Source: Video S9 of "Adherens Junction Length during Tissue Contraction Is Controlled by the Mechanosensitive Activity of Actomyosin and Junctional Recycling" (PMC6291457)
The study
The authors film the amnioserosa, the tissue that contracts during dorsal closure of the living Drosophila embryo, and ask how cells control the length of their cell-cell junctions as their apical surface shrinks. They alter endocytosis, mechanical stretch and E-cadherin levels.

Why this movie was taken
It is the E-cadherin overexpression case. Amnioserosa cells express extra E-cadherin (UAS-Shg driven by the C332.3-Gal4 driver) and carry two markers: Sqh-GFP (green, myosin II) and Tomato-tagged E-cadherin (magenta, adherens junctions at the cell outlines). No external stretch is mentioned. Three panels show the same field: left, merge; middle, myosin; right, E-cadherin. Spinning-disk confocal imaging; the printed clock runs from 0 to 790 s over 80 frames, so about 10 s apart. Scale bar 10 µm.

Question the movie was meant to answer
In cells with raised E-cadherin, what do the junctions look like, where is myosin found within the cells, and how do cell shape and area behave over time?

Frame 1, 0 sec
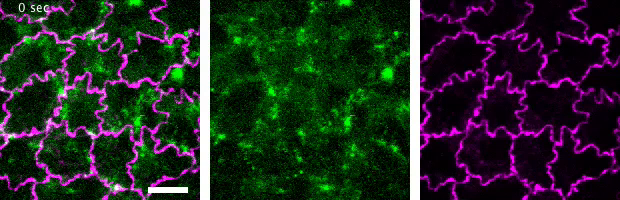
The amnioserosa is a sheet of flat epithelial cells covering the dorsal opening of the embryo, and it contracts as the flanking epidermis closes over it. In this tissue, myosin II is known to assemble in pulses across each cell's apical actin cortex, pulling on the E-cadherin junctions so that the apical area shrinks and relaxes before a net loss sets in. A shrinking apex needs less perimeter, so a cell must either remove junction, in part by endocytosis of membrane and E-cadherin, or let it buckle. Extra E-cadherin tests what happens when the supply of junction material is raised.

At the start, the junctions have more length than the cell outlines need. E-cadherin forms nearly continuous belts that fold into deep, tight zigzags between vertices, while a few borders, such as those between the lower cells, run straighter. A junction under strong end-to-end tension should be pulled straight, so most of these are probably slack. Sqh-GFP does not trace the belts as a continuous cable; myosin II lies in diffuse apical patches and scattered foci, some against bends in the junctions. The patches differ between cells, as expected if the cells pulse out of step, but one frame cannot show pulsing or separate excess junction from a momentary contraction.

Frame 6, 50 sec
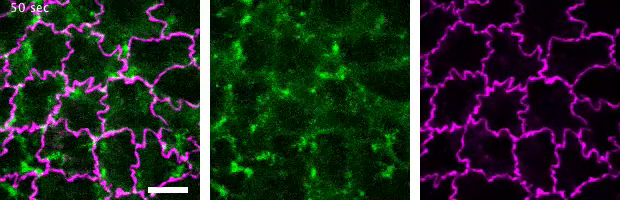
Neighbouring cells pulse out of step, which the first frame could only suggest. In the cell above the upper central cell (the small, heavily folded cell in the middle of the patch), myosin II condenses in the lower corner within 10–20 s, then in the adjoining right-hand cell across their shared junction, and both foci weaken by 50 s. Another focus rises and fades beneath the upper border of the upper central cell itself. Each lies in the apical cortex against a folded junction, so it probably gathers that border inward, and the folds there stay tight or sharpen.

Where myosin disperses, cells appear to relax. The cell farther right loses its bright focus by about 30 s, and its upper border opens into a smooth outward arc; beside it, the right neighbour of the upper central cell loses its myosin strand, and part of its lower border straightens. Some of the slack is therefore reversible, taken up as a cell re-expands or its neighbour pulls. Many other borders remain zigzagged where myosin is weak, which fits surplus junction length. E-cadherin belts show no obvious loss, though 50 s is too short to judge net change.

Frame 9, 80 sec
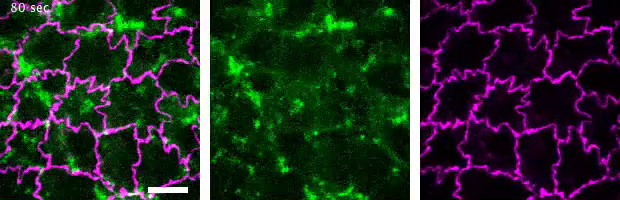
Contraction shifts to new cells while earlier pulses end. In the cell at the top edge, beyond the cell above the upper central cell, myosin II gathers at about 60 s and condenses by 70 s into a bar across the mouth of the junction's U-shaped loop, where it remains. The loop's mouth narrows from about 12 to 10 µm and is drawn up toward the bar, so this pulse probably pulls its arms together and stores the excess junction as a tighter fold.

The cell above the upper central cell has lost the foci at its lower corner and its apex grows by about 11%. Its border with its left-hand neighbour loses some of its kinks as the upper end shifts toward the bar. That fits slack being drawn out by a neighbour's pull, although this cell's own relaxation could contribute. The left-hand neighbour gathers a dense patch in its lower-left corner without yet shrinking.

In the upper central cell, myosin moves from beneath the folded upper border to a medial apical patch, while another patch builds in the upper-left cell beside it. Their shared and outer borders stay crumpled, and E-cadherin remains continuous: these pulses rearrange junction length without visible removal.

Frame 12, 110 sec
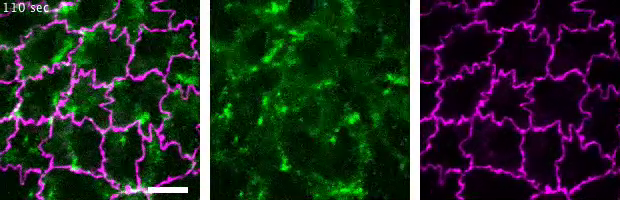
The cell above the upper-left cell assembles a new contractile array, but its apex has not yet shrunk. Its myosin II focus in the lower-left corner at 80 s loosens by 90 s. By 100–110 s myosin forms an oblique bar in the apical cortex beside its right border, close to the E-cadherin belt but separate from it. Cortical flow, fresh assembly or both could move it there. Apical area stays near 187 µm², so force builds before net contraction or is balanced by neighbours.

The bar acts locally: the ends of the cell's right border draw closer, from about 10.5 to 8.5 µm, while that border keeps its kinks, and the folded lower border shifts upward. The upper-left cell beneath expands by 9% into the vacated space. Stored junction thus seems to pay out on one side of a contraction while slack remains on another.

The bar across the U-shaped loop disperses, yet the loop persists, so continued local myosin is not needed to hold it. The upper central cell's medial patch breaks up and a new focus appears in its lower-left corner. E-cadherin belts remain continuous.

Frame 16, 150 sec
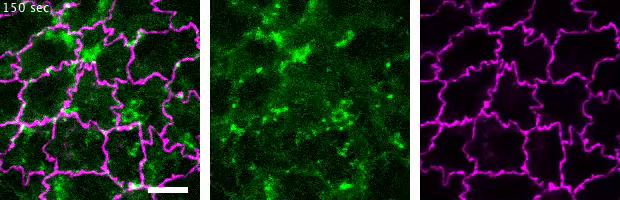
Two neighbouring cells contract together: the cell above the upper central cell loses about 17% of its apex and the cell above the upper-left cell about 7%. From 120 s, myosin II builds in the former from a diffuse patch on its left side, condensing by 130–140 s directly above the folded border with the upper central cell. Its neighbour's bar meanwhile turns and retreats to the upper corner, then weakens. The lower end of the border between these two cells shifts toward the newer focus, probably because one side pulls harder as the other yields.

Beneath that focus, the upper central cell's upper border is squeezed into a narrower, sharper zigzag even though this cell itself grows by about 16%. The contraction thus packs existing junction into folds instead of visibly removing it. In the right neighbour, myosin foci form a loose ring by 140–150 s and the nearby straight segment becomes kinked as that cell narrows, so buckling also forms anew. The upper central cell's lower-left focus compacts and then fades. E-cadherin belts stay continuous, with no obvious removal.

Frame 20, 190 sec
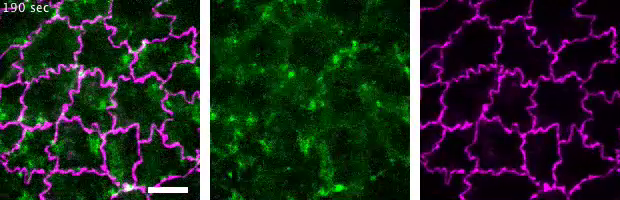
The cell above the upper central cell ends its contraction and re-expands as its right-hand neighbour contracts strongly. The dense myosin II patch against the folded loop thins by 160–170 s and is nearly gone by 180 s; the cell gains about 11% of area, the loop below broadens and its crowded kinks round out, so the tightness probably does depend partly on myosin, though much of the fold remains.

The adjoining right-hand cell shrinks by about 27%. From 150 s, myosin lines the upper-left corner of this cell and overlaps the E-cadherin belt there, an unusually junctional accumulation, and by 180–190 s a focus lies just across the border to its left. That border shortens end to end from about 8 to 5 µm, drawn together by one or both cells.

The right neighbour's myosin ring breaks up, then a focus forms across the shared border in the upper central cell, which stops growing at about 170 s. In the cell below, the lower central cell, a new patch peaks around 170–180 s as the apex loses 16%; the narrow cell to its right then accumulates myosin and shrinks by 14%. E-cadherin remains continuous throughout.

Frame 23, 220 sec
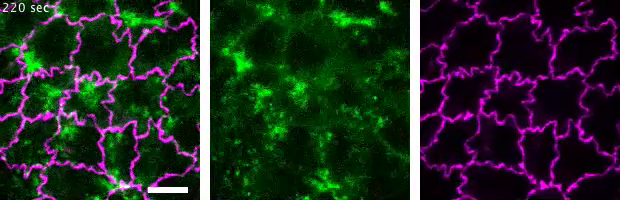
Three neighbouring cells assemble myosin II at nearly the same time, so pulses can coincide even though cells are not synchronised. From 200 s, myosin builds in the lower-left corner of the cell above the upper-left cell and is dense by 220 s. The zigzags beside it crowd together as that lower border shortens end to end, yet the cell's area falls only about 3%. Medial patches meanwhile strengthen in the upper-left and upper central cells, and both lose about 15% of their area. Their shared border shortens but gains kinks, probably because pulling from both sides leaves it slack along its length.

The cells above give way: the cell above the upper central cell gains 23% and the adjoining right-hand cell 19%, drawing out folds. Myosin along the border between them disperses, while the top-edge cell rebuilds its bar by 210–220 s over the same U-shaped loop it gathered earlier. The folds near the bar sharpen, and the corner of the right-hand cell shifts toward it as that cell's left side lengthens and straightens, again consistent with stored junction being paid out. The lower central cell's myosin switches from its right to its left side. E-cadherin belts remain continuous.

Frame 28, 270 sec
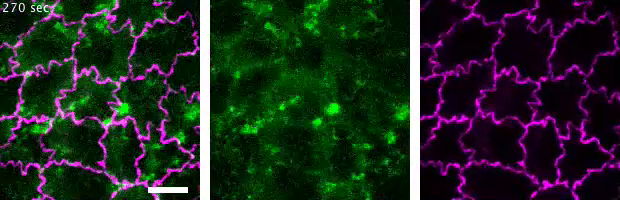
The previous cluster of pulses ends, and much of the folding it produced is reversed. In the cell above the upper-left cell, the corner myosin II focus thins after 230 s and is nearly gone by 250 s; the crowded zigzags beside it then spread into broader waves. The upper central cell loses its medial patch by about 240 s and broadens. The loop in its upper border widens and the kinks below flatten, so relaxation probably draws on junction stored in the folds.

That expansion coincides with contraction next door. From 240 s, the right neighbour gathers myosin against their shared border and compacts it into a dense focus by 260–270 s. The border shortens end to end and buckles into narrower spikes, while most of the upper central cell's outline smooths. Release and packing of junction can thus occur at different borders of one cell. E-cadherin remains continuous, with no clear sign of net junction removal.

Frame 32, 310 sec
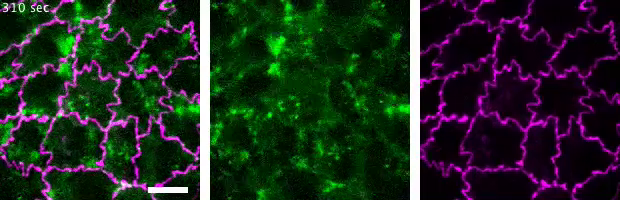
Contraction moves up to the row above the upper central cell, as the right neighbour's focus disperses. That dense myosin II focus loosens by 280 s and is gone by 300 s; the neighbour's area does not change, but the shared border lengthens end to end from about 10 to 11 µm and its spikes open into wider, taller zigzags while the upper central cell grows by 9%. Loss of the focus thus undoes the tight packing, but surplus length remains.

In the cell above the upper-left cell, myosin gathers from 280 s and condenses into a large medial-apical patch beside its right border, with a second patch in the upper-left cell by 310 s. The cell above the upper central cell has a patch at its upper border from 270 s that fades by 310 s, and it loses 22% of its area; the adjoining right-hand cell loses 21%, the first cell 8%. The border between the two patches loses its step and shortens from about 10.5 to 7.5 µm. Its resolved contour shortens with it, so not all of this change is packed into visible folds; finer folding or sliding vertices could account for the rest.

E-cadherin belts remain largely continuous; faint internal signal is too weak to establish uptake.

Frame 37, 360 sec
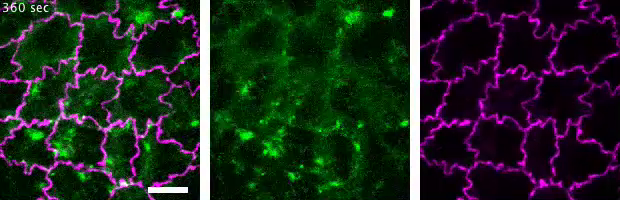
The upper row relaxes, and new pulses arise in the row below and at the top edge. In the cell above the upper-left cell, the large medial-apical myosin II patch is mostly gone by 330 s, whereas the upper-left cell's own patch lasts until about 340 s. The first cell then gains about 28% of its area and the adjoining right-hand cell 26%. The first cell's lower border opens into wide, deep steps, but its contour lengthens along with its span, so straightening alone does not supply the extra perimeter; substantial slack remains.

From 340 s, myosin condenses in the lower-left cell and then in the lower central cell beside it, which loses 15% of its area. Between them, the straight upper part of their border shortens and kinks toward the lower central cell, again suggesting junction packed by contraction.

At the top edge, a medial focus forms from 340 s over the same U-shaped loop as before, with a second focus beside the border to the next cell. The folds between the top-edge cell and the cell above the upper central cell sharpen, and the loop's mouth narrows from about 11.6 to 8.8 µm. E-cadherin belts remain largely continuous, without visible net removal.

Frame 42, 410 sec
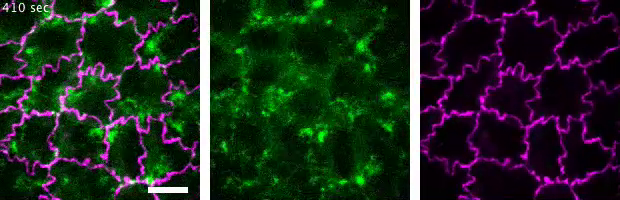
The upper-right pulse hands over to its neighbour. Both myosin II foci fade by about 390 s and the deep folds beneath them open into shallower waves. Myosin then gathers in the adjoining right-hand cell, beside its left border. That border, recently a smooth arc, becomes kinked as the cell loses 21% of its area, while the cell above the upper central cell broadens toward it. The same junction thus gains and loses slack as the cells on either side take turns contracting.

Lower down, the narrow cell right of the lower central cell collects myosin under its upper border by 380 s, and the accumulation then shifts along its left border. Its right neighbour builds a dense patch at its lower-left corner. Their shared border bows toward that patch and lengthens from about 11.5 to 14 µm; its upper part smooths and its E-cadherin line dims by roughly a quarter while the lower part does not, probably because the belt and its stored length are stretched out there. The narrow cell widens despite its own myosin, suggesting the neighbour pulls harder. E-cadherin belts otherwise remain continuous.

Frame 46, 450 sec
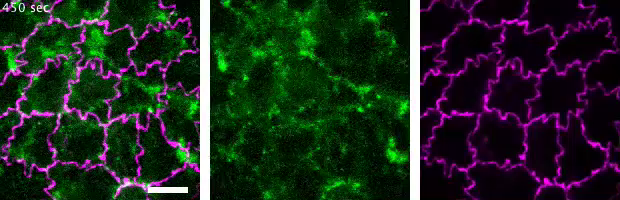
The cell above the upper central cell takes over contraction as the adjoining right-hand cell ends its pulse. The right-hand cell loses its myosin II foci by about 430 s, reaches its smallest area then, and only begins to re-expand leftward. Myosin meanwhile condenses at two places on the left of the contracting cell; by 450 s they join in an apical band and the cell has lost 28% of its area. The cell above the upper-left cell builds its own patches across the same border and loses 16%, so these two cells contract together as they did near 150 s. The border between them folds into a sharper zigzag, and the loops below remain crowded, so the band probably gathers slack junction instead of shortening the belt itself.

The right neighbour's myosin shifts from its lower edge to its right side, partly as a strand spanning the apex, as the cell shrinks by 16%. Lower down, the foci around the narrow cell fade and its right border loses its bow, supporting the idea that the neighbour had been pulling it. That neighbour's new dense patch lies at its opposite side, where the stepped border becomes smoother. E-cadherin belts remain continuous and largely folded.

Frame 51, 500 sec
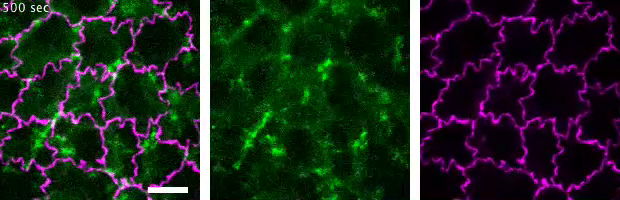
The cell above the upper central cell re-expands by about 16% even as its remaining myosin II moves across the apex. Its band loosens on the left after 460 s and a compact focus gathers at the lower-right corner by 480 s, where it persists. Folds below that corner crowd together, so the focus probably packs slack locally while the cell as a whole relaxes. Cortical flow could carry myosin there, though local assembly is also possible. The cell above the upper-left cell, which contracted in step with it, also re-expands, by 25%.

The right neighbour loses its apical strand and expands leftward by 26% as the upper central cell builds a medial streak and loses 14%, another exchange between neighbours.

Lower down, the lower-left cell assembles a long oblique cable by 490–500 s and shrinks by 14%. The cable's upper end overlaps an unusually straight stretch of the border with the lower central cell, which suggests local tension; its lower end crosses the apex, so this is not a purely junctional cable. Farther right, myosin gathers beside the narrow cell's right border, which buckles. E-cadherin belts remain continuous.

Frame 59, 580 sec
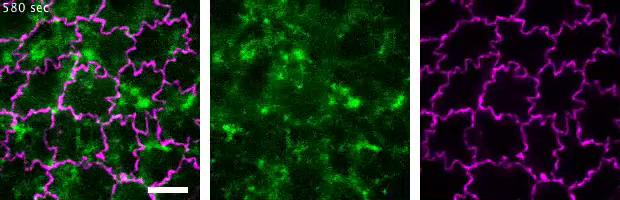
The upper central cell ends its contraction and expands by 24% as its right neighbour takes over and loses 22%. The upper central cell's medial myosin II streak disappears by 530 s; as the cell broadens, its left border smooths into an arc and the crowded folds at its upper right open into a loop. In the right neighbour, myosin lines the shared border from 530 s and forms dense apical foci by 570 s. That border shifts toward the foci, shortens end to end from about 12 to 9.5 µm and keeps sharp spikes, so the upper central cell gains area partly by drawing out folds, while slack remains where its neighbour pulls.

The lower-left cell's cable disperses by 530 s, so it was transient. Myosin then clusters in the upper-left cell, against its lower right corner, until about 550 s, and that cell shrinks before recovering. The adjoining right-hand cell has a pulse at 530–550 s that kinks its left border. By 570–580 s the two cells above the upper-left and upper central cells, having expanded first, build dense patches and contract together again.

E-cadherin belts remain continuous. A faint E-cadherin spot persists inside the lower central cell; it could be an internalised vesicle, but a detached fold or out-of-plane membrane is equally possible.

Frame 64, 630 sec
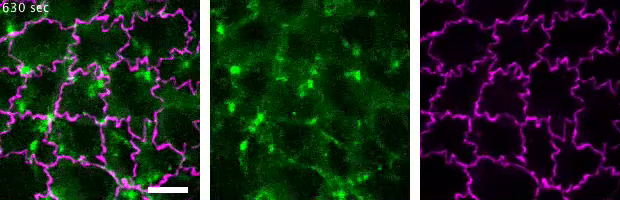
The upper central cell and its right neighbour trade roles again. The neighbour's dense myosin II foci fade by about 610 s. Myosin then gathers beneath the folded upper-right corner of the upper central cell and condenses by 620–630 s. As that cell loses 6% of its area, the neighbour gains 26%, moving the shared border back toward the new focus. The border keeps its zigzags and the corner loop stays tight, so the exchange redistributes slack without using it up.

Below, the cell right of the narrow cell assembles a myosin band at about 580 s that compacts by 600–610 s into a focus at the tip of a deep fold hanging from the right neighbour's lower border. The fold is drawn to a point there, as expected if the focus pulls on it, and the focus is nearly gone by 630 s.

In the cell above the upper-left cell, a diffuse patch compacts by 600 s, then stays as a dense spot at the lower-left corner. The cell broadens from 164 to 189 µm² between 600 and 630 s. A compact focus can thus coexist with cell expansion; it may hold the corner under local tension, or other forces may outweigh it.

The E-cadherin spot in the lower central cell is still faintly visible, its identity unresolved; the belts remain continuous.

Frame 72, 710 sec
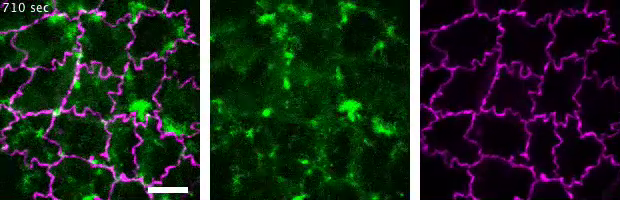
The right neighbour now contracts, losing about a fifth of its area, while the upper central cell hardly changes size: this time they do not simply trade. The upper central cell's myosin II foci fade by about 660 s and its tight corner loop opens, but its area rises only 2% as the cell shifts to the right. The right neighbour first keeps expanding until 660 s, loses its upper-right focus, then builds a dense apical patch at its lower edge between 690 and 700 s. By 710 s the patch reaches into the notch above the narrow cell. This notch had become shallower before the patch appeared, after the focus that drew its tip out had dispersed in the cell below; afterwards it narrows into a tighter fold.

On the upper central cell's opposite side, myosin foci line up along the left border from 660 s as that junction lengthens end to end from about 10.7 to 12 µm and becomes nearly straight. That suggests local tension drawing out slack, although the upper-left cell also widens by 14% and could stretch it. Above the upper-left cell, the apex grows to about 240 µm² at 680 s before starting to contract. E-cadherin belts remain continuous, and most other borders keep their folds.

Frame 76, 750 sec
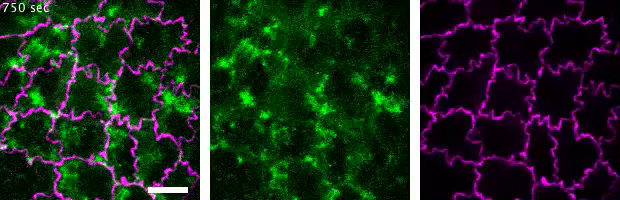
The right neighbour's strong pulse ends but the cell does not yet re-expand: its area stays at about 150 µm² while cells around it build myosin II. Its dense lower patch shrinks and spreads toward the lower-left corner by 740 s, and the notch beneath it opens into a wider, shallower fold, supporting the idea that the patch had been squeezing this junction. The cell shifts leftward while myosin gathers along the shared border inside the upper central cell, which loses 7% of its area. That border loses its deepest step but keeps smaller kinks. On the far side, the cell beyond the right neighbour condenses myosin by 750 s, and the bends there sharpen.

The largest contraction is in the cell above the upper-left cell, which loses 16%. Myosin forms a dense patch in its upper-right corner at 710–730 s and then loosens into a network across the apex, by flow or new assembly. The apex shrinks about twice as fast during the dense patch as during the network, which probably completes the contraction. The upper-left cell starts its own patch.

The E-cadherin belts remain largely continuous; contraction still redistributes folds without visible net junction loss.

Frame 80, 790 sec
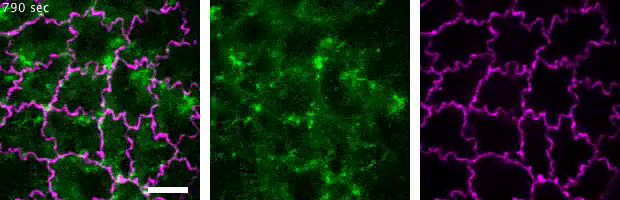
The upper-left cell contracts most as the upper central cell relaxes: myosin II that built there by 750 s accompanies a 16% loss of its area before the patch fades. The upper central cell's myosin breaks up along its right border by 770 s and the cell broadens by about 5%; the lower part of that border loses kinks and straightens. From 780 s, myosin condenses in the lower-right corner of the cell above, against folds that stay tight, with almost no change in that cell's area yet. The right neighbour re-expands slightly although it keeps a patch at its upper-right corner.

In the cell above the upper-left cell, the network compacts at 760 s into a patch with a strand toward the right corner, drifts to the lower left and largely disperses by 790 s, leaving a cleared apex that has begun to grow again.

The movie thus ends with apical myosin still pulsing and E-cadherin belts still continuous and folded. Slack moves between borders without visibly running out, consistent with excess junction under raised E-cadherin, although attributing it to overexpression requires control embryos.

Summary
Amnioserosa cells contract through transient apical myosin II assemblies that pull on E-cadherin junctions. Here the junctions carry more length than the cell outlines need, and they are already deeply folded at 0 s. Each cell's apical area swings by roughly 10–30%, most cells with about 110–180 s between successive peaks, and is usually smallest 0–20 s after its bright myosin peaks. Neighbours share no fixed phase: the two cells above the upper-left and upper central cells often contract together (near 150, 300, 440 and 600 s), others alternate. Foci often gather nearby borders into tighter folds, as at 130–150 s above the upper central cell and at 260–270 s in the right neighbour. When myosin disperses, or a neighbour pulls, cells broaden and some folds open (230–250, 280–310 and 500–580 s). At 790 s pulses continue and the belts remain continuous and folded. The folds thus probably act as a store of junction, packed by contraction and partly paid out by stretch, without visible exhaustion.

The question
The movie answers the descriptive question clearly. Junctions are continuous and wavy from 0 to 790 s: a typical border spans only about 86% of its own contour. Myosin II lies mainly in medial-apical foci, patches and occasional strands, often near junctions (150, 360, 580 s); it sometimes overlaps them but forms no lasting continuous junctional cable. Cell shape and apical area fluctuate without tissue-wide shrinkage: eight well-tracked cells average about 157 µm² at first and 162 µm² near the end, although the narrow cell drops from about 140 to 105 µm². The summed contour of the interior borders stays at 159–173 µm. E-cadherin brightness falls steadily by about a third, which bleaching alone could explain.

Whether raised E-cadherin causes the waviness is partly answered. By the same measure, borders span about 94% of their contour in the paper's unstretched cells with the same markers and 97% in its E-cadherin knock-down, and junctional myosin relative to medial myosin is lower here (about 1.5 against 2.3–2.4). These are single embryos with larger cells, and endocytosis is not measured. Medial predominance itself is not new: in other wild-type amnioserosa, junctional myosin is also low relative to apical myosin (PMC4656187). The periods fall within the 90–360 s reported there.

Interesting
1. Some neighbours seem to trade contraction and expansion. The areas of the upper central cell and its right neighbour oppose each other clearly in the first 290 s (r about −0.7) but only weakly between 500 and 750 s, and over 13 neighbour pairs the average correlation is near zero (0.06). Stretch from one cell might trigger myosin in the next, or independent oscillators with similar periods might drift in and out of phase. Confidence: moderate for individual exchanges, low for coupling. Test: longer recordings with time-shifted controls, then local inhibition or activation of contractility in one cell.

2. Visible folds may not be the whole store. The border between the two contracting upper cells loses about a third of its resolved contour (12.8 to 7.9 µm, 250–290 s), and the narrow cell's right border lengthens at 360–410 s while E-cadherin in its upper part dims by about a quarter. Folds below resolution, tilt out of plane, sliding vertices or true stretching of the belt could explain this. Confidence: moderate for the changes, low for the cause. Test: faster, finer z-stacks with photomarked junction segments.

3. E-cadherin stays concentrated at a vertex at the lower edge, with overlapping myosin at 0, 150 and 360 s; a small, arched cell outline below it is already in view by 130–200 s, as the tissue shifts. This could be a stable multicellular vertex, or a constricting cell preparing to leave the sheet. Confidence: moderate for the enrichment, low for its meaning. Test: longer, wider-field imaging with z-stacks and vertex ablation.

